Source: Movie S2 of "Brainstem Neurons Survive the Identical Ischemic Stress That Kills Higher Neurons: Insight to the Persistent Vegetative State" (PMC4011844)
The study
The authors compare how neurons in higher brain regions and in the brainstem respond to simulated ischemia in live rodent brain slices, using oxygen/glucose deprivation (OGD) or drugs acting on the Na+/K+ pump, with light transmittance imaging, patch recording and two-photon microscopy.

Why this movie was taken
It tests direct pump block in higher brain regions. A live 400 µm coronal slice (probably Sprague-Dawley rat; the caption does not say) is bathed in 100 µM ouabain, a Na+/K+ pump inhibitor, for 10 min, then returned to control saline for 30 min. Single panel, near-infrared light, no fluorescent marker. Pseudocolor shows the percent change in light transmittance relative to a control image taken at the start. Blue towards yellow and red means increased transmittance, read as cell swelling; purple means decreased transmittance (more light scatter), read as dendritic beading and injury. Labels in the frames mark neocortex and striatum. Each image averages 16 video frames; frame interval and scale are not given, and no clock is visible in the frames supplied.

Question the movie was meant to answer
Does light transmittance change in neocortex and striatum during and after ouabain, and if so where, when and in what way?

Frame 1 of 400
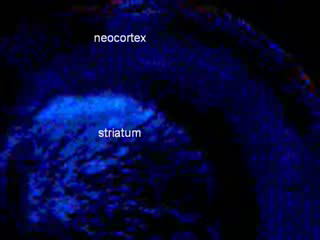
This slice holds neocortex arching over striatum, with the corpus callosum and external capsule running between them. Neurons and glia here normally spend much of their ATP on the Na+/K+ pump, which exports the Na+ that leaks in, recovers K+, and so holds the membrane potential and cell volume. Ouabain blocks that pump directly, without removing oxygen or glucose. In human neocortical slices 100 µM ouabain evokes a spreading depolarization after 5–10 min, with a wave of increased light transmittance as cells swell and a later fall as dendrites bead (PMC3137632). The experiment asks whether pump block alone does this in both regions.

The neocortex is still close to its control state, with only weak, patchy signal. The dorsal striatum already transmits more light in a compact band with a sharp upper edge against the callosum, while ventrally the increase is weaker and broken by unchanged streaks, which fit the myelinated fiber bundles that thread the striatum. Gray matter there may be swelling slowly before any depolarization, or the image may simply be offset from its control; one frame cannot separate these or show whether the band is spreading. No region shows the broad transmittance loss expected of dendritic beading.

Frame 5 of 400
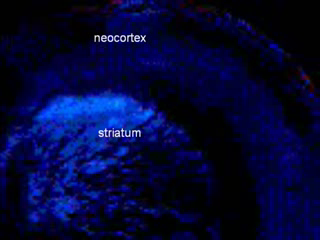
Nothing can be said yet about how neocortex or striatum is changing, because these first frames all repeat one image. The striatal band that neither spreads nor brightens, and the faint cortical signal without a focus of swelling, are therefore the same moment seen again, not evidence that cells are holding steady.

If pump block is already taking hold, K+ and glutamate may be building up without yet causing enough swelling to detect, but no later time point is available to test that.

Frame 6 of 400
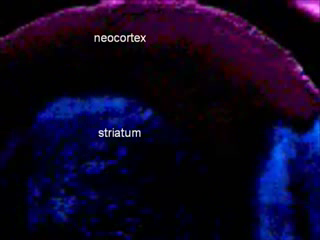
Lateral neocortex has probably entered a spreading depolarization. It transmitted almost no extra light in the previous frame, but now a sharply bounded domain does, brightest along its dorsal and deep edges and weaker inside. That fits a front where neurons and glia are taking up Na+, Cl- and water, with tissue behind it already past its peak. Pump block would let K+ and glutamate build up until one patch ignites and recruits its neighbours. Direction cannot be read from one frame, though dorsal cortex still lies ahead of the edge. So large a change in one step suggests a long gap between images.

Dorsal and superficial cortex now transmits less light, but I would not call this beading: striatum and part of the bath outside the slice shift the same way in the same step, so a fall in illumination probably contributes to all three. The striatal band has dimmed in place and shows no sign of a front.

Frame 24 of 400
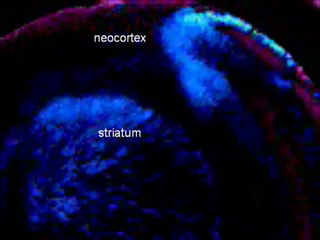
A spreading depolarization is now clearly travelling through the neocortex, from lateral cortex toward the dorsal midline. A swollen band spanning most of the cortical depth has swept up to the crown of the arch, recruiting quiet tissue ahead, probably as K+ and glutamate released by depolarized cells ignite their neighbours. The front has not crossed the white matter into striatum.

Behind it the extra transmittance fades quickly, except in a bright strip just under the pia. With the pump presumably still blocked, true volume recovery is unlikely; dendritic beading may instead be starting to scatter light and mask the swelling. Thin zones in the wake do transmit less than control, but superficial cortex was at least that far below control before the wave reached it, so they do not yet show injury.

The striatum brightens in place, without a front. Illumination recovering from its earlier fall probably contributes, and slow swelling is possible.

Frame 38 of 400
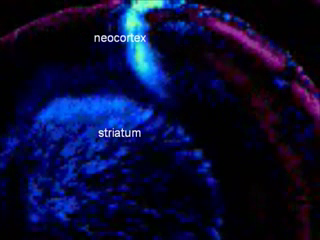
The depolarization is still recruiting neocortex toward the midline and its cells swell more strongly, but it is slowing: between successive images the front now covers about half its earlier distance in deep layers and about a third superficially. The band has moved past the crown of the arch and become narrower and brighter, as tissue behind it rapidly loses extra transmittance. Neurons there probably depolarize almost together as K+ and glutamate reach them. Why it slows is not shown; in barrel cortex deprived of oxygen and glucose such waves run preferentially in layer 4 (PMC5736969), so medial areas with a thinner layer 4 may conduct less well. The front still tapers out at the white matter, where neuronal cell bodies and synapses are sparse.

In its wake, dendritic beading now has better support. Superficial lateral cortex transmits clearly less than control in a thick strip beneath the pia, and less than before the wave, with a fainter strip deeper, while quiet cortex ahead has drifted back toward control. Superficial layers are rich in apical dendrites, which may explain the strip's position, though beads cannot be resolved here.

In striatum, small foci brighten along the whole lateral border beside the external capsule. This may be local swelling starting, but no front has formed.

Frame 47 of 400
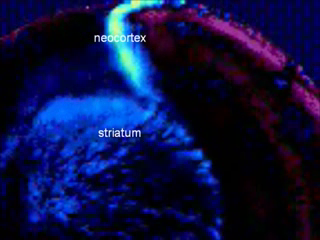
The depolarization keeps recruiting neocortex toward the midline, but its advance between images has roughly halved again, so the band has moved only a short step medially. Cells at its front still swell strongly through mid-depth and under the pia. Its deep tip now reaches farther into the white matter and almost meets the dorsolateral corner of the striatum. Rising K+ could be leaking across there, but I see no front crossing, and the two swollen areas may simply have grown toward each other.

Dendritic injury probably follows close behind the wave. The superficial strip of transmittance loss now extends medially almost to the trailing edge, with faint patches deeper. Bath outside the slice has meanwhile shifted toward higher transmittance, so illumination drift cannot explain this loss.

That same shift could inflate the striatal signal. Still, foci along the lateral border brighten together from the dorsolateral corner to well below it, and had begun before the shift and before the cortical tip arrived. Local striatal swelling is therefore probably real, though not yet a travelling wave.

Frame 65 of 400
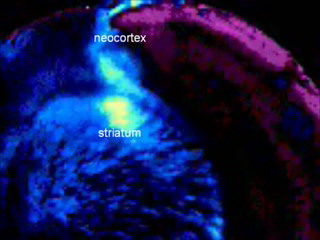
Striatum has now ignited its own spreading depolarization. Foci all along the upper lateral border beside the external capsule, from the dorsolateral corner to about mid-height, swelled gradually together and peaked together, and a front then left that border inward. Its dorsal end became a strongly swollen focus, the brightest tissue in the slice, which moved medially and slightly ventrally. The border behind is losing its extra transmittance, so this is a travelling front, not uniform swelling. The bath signal fell back over the same period, so drift cannot explain it.

The cortical band's deep tip met the striatum at the corner, so K+ and glutamate may have leaked across there. Yet border tissue far from the tip rose in step with the corner, and the ventrolateral border peaks only a little later, which favours striatal tissue under pump block reaching threshold by itself. In rat slices deprived of oxygen and glucose, striatum likewise generates depolarizations with foci of its own, 1–2 min after the cortical ones (PMC8094470).

In neocortex the front now barely advances medially, its mid-depth part ahead of its subpial part. Superficial transmittance loss has reached the trailing edge and deepened, consistent with dendritic beading soon after depolarization. A faint new patch in medial superficial cortex may be early swelling.

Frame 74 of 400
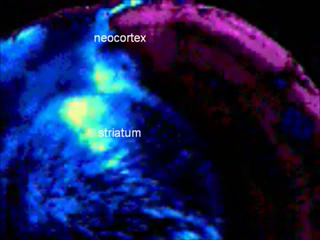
The striatal depolarization is spreading medially and ventrally, and its front has lengthened from one focus into an arc of strongly swollen tissue running down from the dorsal striatum. Farther ventrolaterally, the swollen border tissue has become a strip that has likewise left the external capsule and extends medially. Arc and strip move in together from the same border, so they are probably parts of one front; the weakly swollen, streaky tissue between them is rich in unchanged streaks, probably myelinated bundles that dilute the signal. The dorsolateral striatum behind has lost nearly all its extra transmittance. With the pump presumably still blocked, beading may be offsetting the swelling, but no clear fall below control shows yet.

In neocortex, the medial superficial patch is now definite swelling: it brightened and extended deeper while quiet tissue still separated it from the main front. This suggests a second ignition, or a wave entering from outside the view. The original front advances slowly, weakening under the pia, while superficial transmittance loss deepens slightly in its wake.

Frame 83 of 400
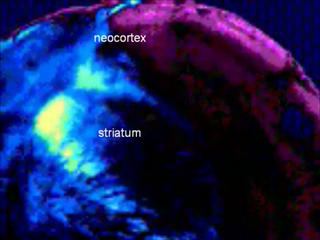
The striatal depolarization is now sweeping medially as a largely continuous front, leaving much of the lateral striatum near its control transmittance. The dorsal swollen focus has moved medially, and foci below it now nearly link it to the ventrolateral strip, which has itself shifted medially and ventrally. This is what one front broken by fiber bundles should look like. The rapid fade behind it repeats the cortical sequence, so beading is probably starting to offset the swelling, but transmittance has not fallen clearly below control.

In neocortex, the original front creeps medially and its mid-depth peak weakens. The medial patch has spread deeper while its bright subpial core has shrunk to a thin streak, and moderate swelling now bridges the deeper tissue between the two, so two fronts appear to be converging. The bath has brightened again, inflating faint increases, but the patch's core began fading before that. Transmittance loss in lateral cortex deepens and reaches below the superficial strip despite this shift, strengthening the case for progressive dendritic injury.

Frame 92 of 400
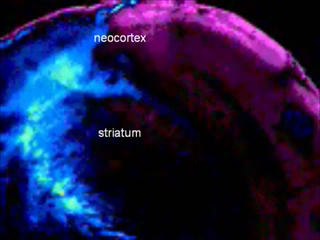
The striatal depolarization has joined into one thin front that is now sweeping the medial striatum. The large dorsal focus has shifted medially and broken into smaller, weaker foci, while the strongest swelling has moved ventrally along the arc. The ventrolateral strip has merged with its lower end, supporting parts of one front over lasting separate waves. The dorsal weakening may mean that this part is running out of unrecruited gray matter at the medial border.

Behind it, dorsolateral striatum shows its first faint patches below control. Dendritic beading may therefore be starting here too, later than in cortex, but the bath signal has fallen back, so drift could contribute to so small a loss.

In neocortex, the mid-depth peak has moved medially into the bridging tissue, and the two swollen areas now form one domain. Medial superficial cortex keeps losing its extra transmittance. Lateral cortex darkens further, with the loss now more uniform below the superficial strip, consistent with injury deepening after the wave.

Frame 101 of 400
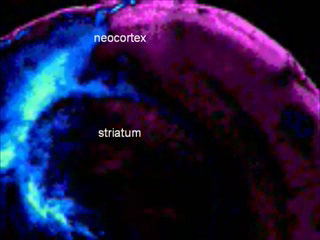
The striatal depolarization has swept most of the striatum in view and is now concentrated at its medial and ventromedial margin. The dorsal and central tissue that was still swollen has faded to a few weak patches, while the strongest swelling has shifted into a narrow ventromedial rim. The front is probably running out of unrecruited gray matter there.

Behind it, the patches below control have become clearer dorsally and now appear in central striatum too. The bath shows no matching shift, so drift is a weaker explanation and early dendritic beading a better one, though the loss is far smaller than in cortex.

In neocortex, the mid-depth peak has lengthened into a strongly swollen band through deep medial cortex, curving down toward the midline, where the two cortical fronts have met. A separate bright focus has appeared beside the medial striatum, a position that fits septum, and has already shifted slightly ventrally. Tissue there is probably being recruited too, and only a narrow gap separates it from both the deep medial cortex and the striatal rim; which helped ignite it is unclear. Medial superficial cortex is beginning to fall below control, following the lateral sequence.

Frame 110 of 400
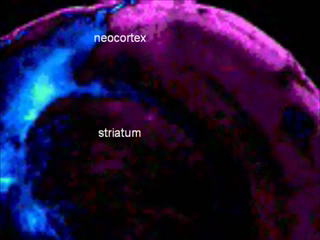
The striatal depolarization is burning out at its medial border. The strongly swollen ventromedial rim has shrunk to a weaker patch at the ventral edge of the view, and the scattered swelling just lateral to it has nearly gone. No second wave follows, probably because cells already depolarized with their pumps blocked cannot restore the ion gradients needed to fire another. Small patches below control are spreading through dorsal, central and now ventral striatum, consistent with beginning dendritic beading, but still faint compared with cortex.

In neocortex, the deep medial band is shrinking to a compact focus, and its trailing edge has moved medially, leaving more tissue near or below control. Transmittance loss in superficial lateral cortex is slightly stronger, so injury there is not reversing.

The focus in presumed septum keeps moving ventrally from image to image as it shrinks, so a small front is probably travelling down the midline tissue beside the striatum.

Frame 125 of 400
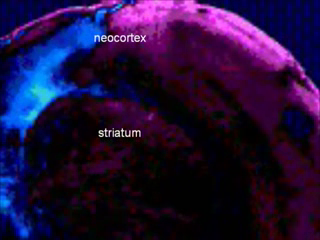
The striatal depolarization is nearly over in this view. The last swollen patch at its ventromedial edge has shrunk to a thin, weak strip, and the residual swelling along the medial border is fading. Faint loss below control now reaches medial striatum, following the front's path. The bath has shifted toward higher transmittance, so drift cannot explain this loss, and early dendritic beading is the likelier cause.

The tissue beside the medial striatum has also lost most of its swelling, and its bright midline focus has moved a little further ventrally as it dimmed. This tissue now ends abruptly against the still-swollen region above, which supports placing that focus in septum.

In neocortex, the deep medial peak is weakening and the trailing edge creeps medially, but moderate swelling persists there. A thin strip over the dorsal striatum also persists; it probably includes callosum, where few dendrites are available to bead and mask swelling. Lateral cortex stays well below control, with no recovery.

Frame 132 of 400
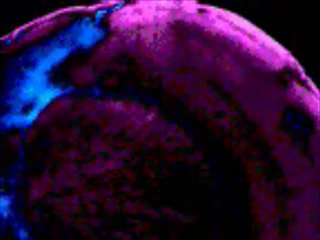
Striatum is moving from residual swelling into a more general loss of transmittance, as neocortex did earlier, and no second depolarization follows. Patches below control have merged across dorsal and central striatum, and the dorsomedial part, which still held faint swelling, has now joined them. The bath signal fell early in this interval, so drift probably contributes, but striatal loss kept deepening after the bath had settled. Dendritic beading is therefore still the likelier cause, though the loss remains much weaker than in superficial cortex.

In medial neocortex, the deep peak has faded and the swollen domain is narrowing, with no sign of new recruitment. Its strongest remaining signal hugs the dorsomedial edge of the striatum, probably largely in callosal white matter, where there are few dendrites to bead. The presumed septum has lost most of its swelling, but where its front stopped ventrally a small remnant stays about as swollen as medial cortex. Lateral cortex shows no recovery, and its loss deepens slightly at mid-depth.

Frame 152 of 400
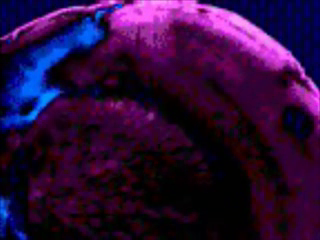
Neocortex and striatum are now in the aftermath of their single depolarizations: residual swelling is shrinking and transmittance loss is slowly spreading, with no new front. In medial cortex the swollen band is thinner and its peak beside the dorsomedial striatum is dimmer, while the tissue along its lateral edge sinks toward or below control. Striatal loss has become more even dorsally and centrally, and faint loss now appears in the presumed septum, whose ventral remnant loses its weak margins but keeps a steady swollen core. The bath has just shifted toward higher transmittance, so drift does not explain these losses, and dendritic beading remains the likelier cause.

The strip over dorsal striatum has mostly faded, but to near control, and the external capsule also stays near control between gray matter that has fallen below it. That contrast fits white matter having few dendrites to bead. Superficial cortex stays the most affected and shows no recovery. Whether washout has begun cannot be told here.

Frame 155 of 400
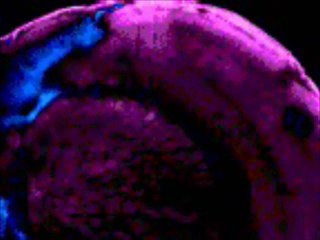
Neocortex and striatum remain in the same post-depolarization state, and this interval holds only one small step of change. Transmittance loss looks slightly more even in dorsal and central striatum and at mid-depth in lateral cortex, and the swollen medial cortex retreats a little at its lateral edge. The bath outside the slice fell back to near control in that same step, so a loss this small could be drift and does not by itself show that dendritic injury advanced.

The stability is still informative. No tissue re-ignites, the superficial cortex shows no recovery, and the swelling in deep medial cortex beside the dorsomedial striatum persists, as does the small ventral remnant in presumed septum. Cells that have depolarized with blocked pumps probably still lack the ion gradients to fire another wave, while the remaining swollen tissue, partly callosal, changes slowly.

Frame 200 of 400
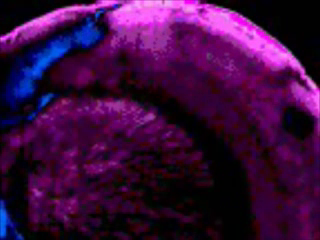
Dendritic injury is probably still deepening in both regions, well after the single depolarization ended. The bath outside the slice begins and ends this interval near control, so drift does not explain the net added loss. In striatum, transmittance falls further dorsally, centrally and ventromedially; part of a late step coincides with a fall in the bath, but further loss follows it dorsally. The ventrolateral part, although depolarized early, stays nearest control, so time since the wave does not alone set the loss; it also swelled least, so myelinated bundles may dilute both signals there. Superficial cortex also loses more, including a thickening subpial strip medially.

Residual swelling in deep medial cortex retreats and dims, while the presumed septal remnant narrows at its margin and holds its core. The probably callosal strip beside dorsomedial striatum fades mostly toward control, which may be true volume relaxation where few dendrites can bead. External capsule stays near control.

No tissue re-ignites and no lost transmittance returns. If washout has begun, it has not visibly reversed the injury. In rodents the neuronal α3 pump binds ouabain with far higher affinity than α1 (PMC6762055), so neuronal pump recovery may lag.

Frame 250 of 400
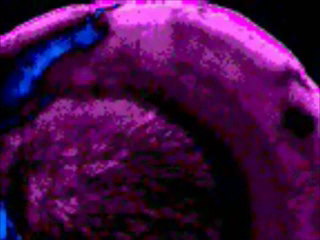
Dendritic injury is probably still spreading slowly through tissue that depolarized once and has not recovered. In lateral neocortex, the patchy mid-depth loss of transmittance becomes more continuous and extends deeper, so it no longer belongs mainly to the subpial strip. In striatum, scattered loss under the callosum merges into an almost even dorsal band, while the ventrolateral part stays nearest control. Most of this built up gradually and persisted while the bath shifted toward higher transmittance. The bath's return to control may exaggerate the last step.

The swollen strip beside dorsomedial striatum has now nearly gone, to near or slightly below control. Real volume relaxation remains possible if it is callosal, but scattering in adjoining gray matter could contribute. Deep medial cortex keeps a narrower swollen band, and the presumed septal remnant persists.

With no new front and no reversal, washout, if under way, has not visibly rescued either region. Lingering ouabain or structural damage that outlasts pump block could explain this.

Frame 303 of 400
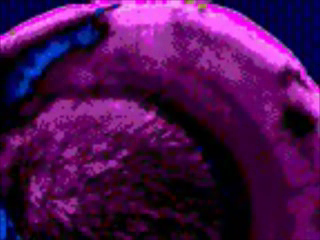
Dendritic injury is probably still deepening slowly in tissue that depolarized once, with no sign of recovery. In dorsal striatum, cells under the callosum lose more transmittance and their patchy loss becomes a more solid band, while the central and ventromedial patches also strengthen. Ventrolateral striatum still stays nearest control. At mid-depth in dorsal and lateral neocortex, patches of stronger loss enlarge and begin to join. These changes build up gradually and persist when the bath brightens at the end, so drift does not explain them.

The swollen band in medial cortex and the presumed septal remnant dim gradually through the interval, most clearly late, before the bath brightens. They do not rebound when it does, so this is a real fall, from either relaxing cell volume or added scattering. Beside dorsomedial striatum, the old swelling is essentially gone. The few high-scale specks at the pial edge sit within the strongest loss and are probably color-scale overflow, not renewed swelling. Washout, if under way, still rescues neither region.

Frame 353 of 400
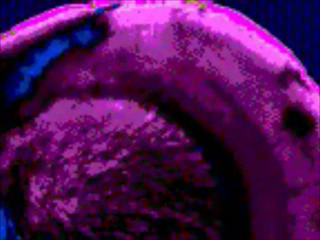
Dendritic injury is probably still deepening, but only slightly, and most of the visible change comes early in the interval before the tissue nearly levels off. In dorsal striatum, the loss of transmittance under the callosum fills in to an almost unbroken band that reaches a little further ventrally. At mid-depth in lateral neocortex, scattered spots of stronger loss multiply between the larger patches. The bath dips to control and then returns to its starting level, yet these losses remain, so drift does not explain them.

The gain is small next to the loss that followed the waves, perhaps because most vulnerable dendrites have already beaded. Ventrolateral striatum and external capsule stay nearest control. The swollen medial cortical band dims slightly, while the presumed septal remnant persists.

No front re-forms and no lost transmittance returns. This late in the movie, washout has probably begun, so the persistent loss suggests lasting structural injury, lingering pump block, or both; transmittance alone cannot separate them.

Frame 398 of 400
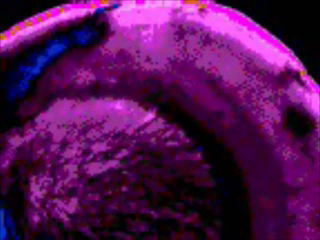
Dendritic injury is probably still creeping forward at the end of the movie, with no sign of rescue. Loss of transmittance in dorsal striatum fills in slightly further ventrally, and at mid-depth in lateral neocortex small patches join a little more. The bath drops to control at the start and flickers up and back once at the end, so drift may explain the first and last small steps but not the slow additions between them. Overflow specks multiply along the medial pia, where loss is strongest, though slight tissue movement at the edge could contribute. The swollen medial cortical band dims again; the septal remnant persists, more weakly.

Overall, pump block alone drove one depolarization through each region, neocortex first, recruited by a lateral wave and a second swelling from the medial side, and striatum later, from its lateral border. Each swelled the tissue at its front and left lasting, probably dendritic, injury, stronger in superficial cortex and weakest in ventrolateral striatum. With washout presumably near its end, neither region recovers its lost transmittance; lingering ouabain and structural damage both remain possible.

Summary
Neurons and glia in this slice depend on the Na+/K+ pump to hold their ion gradients and volume. With ouabain, neocortex depolarized first: a sharply bounded swollen front appeared laterally at frame 6 and swept toward the midline, slowing steadily as it passed the crown and barely advancing superficially by frames 56–65. Probably K+ and glutamate released by depolarized cells recruited their neighbours. A second swollen patch arose in medial cortex (frames 65–74), and the two fronts converged by about frame 92. Striatum ignited later. Tissue along its lateral border beside the external capsule swelled gradually (frames 24–56), its upper half peaked together at about frame 56, and one front then swept medially and ventrally, nearly burnt out by frame 125. A small focus, probably in septum, travelled ventrally at frames 96–119.

Behind each front swelling faded quickly, and transmittance then fell below control, promptly in superficial cortex and later and more weakly in striatum. This probably reflects dendritic beading, which this imaging cannot resolve. The loss deepened slowly through frame 398. No second front formed in tissue that had already depolarized, and the lost transmittance did not return.

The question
The movie answers where, in what order and in what way clearly, but when only partly. Transmittance changes in both regions: a travelling increase, then a lasting decrease. The increase crosses neocortex from lateral to medial, meeting a second front from the medial side (frames 6–110), and striatum from its lateral border to medial and ventral (frames 56–125). The decrease is clear in superficial cortex from frame 38 and strongest there, appears in striatum from about frame 92, and stays weakest in ventrolateral striatum and external capsule.

The file holds 88 distinct images. Spread evenly over the stated 40 min they would be about 27 s apart, but the spacing and the start relative to ouabain are not shown, so the delay after ouabain and the changes belonging to washout cannot be assigned. The loss persists to the end, but beading, cell death and lingering pump block cannot be separated. The paper's other movie shows the same order under oxygen/glucose deprivation, a cortical wave, then a striatal one, then cortical loss, but this is one slice without an untreated control.

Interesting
First, striatum ignited along much of its lateral border at once, although the cortical front's deep tip touched only the dorsolateral corner. The border had been swelling before the tip arrived, which favours border tissue reaching threshold by itself, as striatum does in other slices (PMC8094470). Leaked K+ could still have helped at the corner. Cutting the white matter between the regions before ouabain, with K+ electrodes on both sides, would test this.

Second, deep medial cortex kept residual swelling to frame 398, though shrinking, while neighbouring cortex fell below control. It lies where the two slowing cortical fronts met. Its dendrites may resist beading, or its glia may stay swollen. The persistence is clear; the cause is a guess. Two-photon imaging of labelled dendrites and astrocytes there would separate these.

Third, striatal tissue that was brighter at frame 1 also swelled most as the wave passed and lost most transmittance by frame 398 (rank correlations 0.94 and -0.92 across the striatum); the match is much weaker in cortex (-0.33). Gray matter with few myelinated bundles may give larger signals of either sign, or baseline brightness may scale the percentages. The match is clear, its meaning uncertain. Raw images, a vehicle control and myelin staining would help.

